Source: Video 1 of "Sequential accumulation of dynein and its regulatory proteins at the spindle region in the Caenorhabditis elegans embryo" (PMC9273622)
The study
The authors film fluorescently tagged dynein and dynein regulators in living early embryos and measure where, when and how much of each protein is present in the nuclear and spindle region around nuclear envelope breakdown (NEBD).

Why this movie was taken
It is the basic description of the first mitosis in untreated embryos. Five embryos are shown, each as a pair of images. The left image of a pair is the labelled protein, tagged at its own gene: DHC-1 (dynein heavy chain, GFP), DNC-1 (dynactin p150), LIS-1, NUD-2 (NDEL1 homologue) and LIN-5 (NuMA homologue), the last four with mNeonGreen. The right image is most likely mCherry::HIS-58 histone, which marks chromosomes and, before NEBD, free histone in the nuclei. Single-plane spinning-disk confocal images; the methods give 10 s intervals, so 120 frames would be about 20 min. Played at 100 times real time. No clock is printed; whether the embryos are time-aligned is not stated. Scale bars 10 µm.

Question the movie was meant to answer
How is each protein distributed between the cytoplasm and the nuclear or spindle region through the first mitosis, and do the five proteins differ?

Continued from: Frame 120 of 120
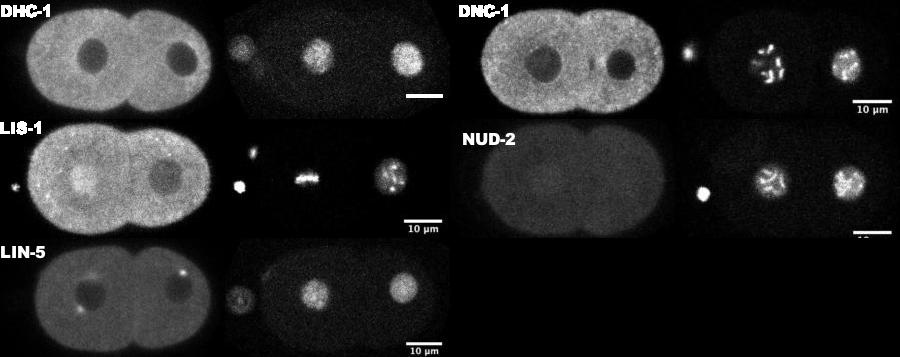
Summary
Each zygote uses its microtubules, motors and nuclear envelopes to bring two genomes together, segregate them and rebuild nuclei. The embryos are not in step; times assume 10 s frames. The DHC-1 and LIS-1 pronuclei met by about 2.5 min (frame 16), two-thirds of the way toward the posterior, after slow, then fast, migration of the maternal pronucleus. From other work, the fast phase is a dynein-driven pull by the sperm asters (PMC5838244). The joined pairs then centred and turned as chromosomes condensed.

Envelopes became permeable at about 4 to 5 min in LIS-1, 5 to 6 min in DHC-1, DNC-1 and NUD-2, and 7 to 9 min in LIN-5, the sperm pronucleus leading in each. All five proteins then accumulated in the nuclear or spindle region. Anaphase began at about 7 min in LIS-1 and 10.5 to 11 min in LIN-5; spindle signal fell, while DNC-1 and LIN-5 persisted at poles. Re-formed nuclei excluded all five by about 15 min. By 20 min, LIS-1's AB had a second metaphase plate while P1's envelope was still closed.

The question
The movie answers partly: the qualitative cycle is clear, but amounts and exact order are not. All five proteins shift from cytoplasm to nuclear or spindle region around NEBD and return during mitotic exit. They differ in timing. NUD-2 starts excluded, rises from about frame 9 and passes the cytoplasmic level by frames 15 to 18, well before NEBD. LIS-1 enters as free histone leaves (21 to 30). LIN-5 follows histone loss by about 10 s (46 to 51) and marks poles strongly. DNC-1 and DHC-1 enter about 20 and 45 s after it (33 to 49). On the displayed scale the peaks are about 1.3 times the cytoplasm for LIS-1, 1.5 to 1.6 for DHC-1 and LIN-5, 2 for DNC-1 and 5 for NUD-2. Inert 150 kDa dextran, filmed in the same study, also reaches about 1.3, so only the excess clearly calls for binding or transport. Exclusion returns by frame 89. With one unaligned embryo per protein, one plane and differing brightness, kinetics cannot be ranked precisely.

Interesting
NUD-2 enters intact-looking nuclei during prophase, is excluded from new nuclei, and enters again as each daughter condenses, AB before P1, ending above the cytoplasm in both. This could mean cell-cycle control of import, export or binding. I am confident of the pattern, not the mechanism. FRAP before NEBD and NLS or export-signal mutants would test it.

The sperm pronucleus opens before the maternal one, by about 10 to 30 s, in all five embryos: it loses free histone first, and in LIS-1, NUD-2 and LIN-5 it also fills first. In the study's nocodazole-treated embryos, where the pronuclei stay apart, NUD-2 and LIS-1 again fill the sperm pronucleus first, so microtubule pulling is unlikely to set the order. Proximity to the centrosomes is a good candidate, since pores there are dismantled first (PMC10355831). Confidence is fairly high for the order, moderate for the cause. Removing centrosomes, or detaching them from the sperm pronucleus, would test it.

LIN-5's posterior centrosomal focus stretches and fragments while the anterior one stays compact, and DNC-1's posterior focus also forms a bar. LIN-5 and dynactin probably sit on pericentriolar material torn by stronger posterior pulling, as other work supports: removing GPR-1/2 suppresses the expansion (PMC5829501). I am fairly sure of the asymmetry and moderately of the cause here. Repeating that depletion with LIN-5 and DNC-1 labelled should keep their posterior foci compact.

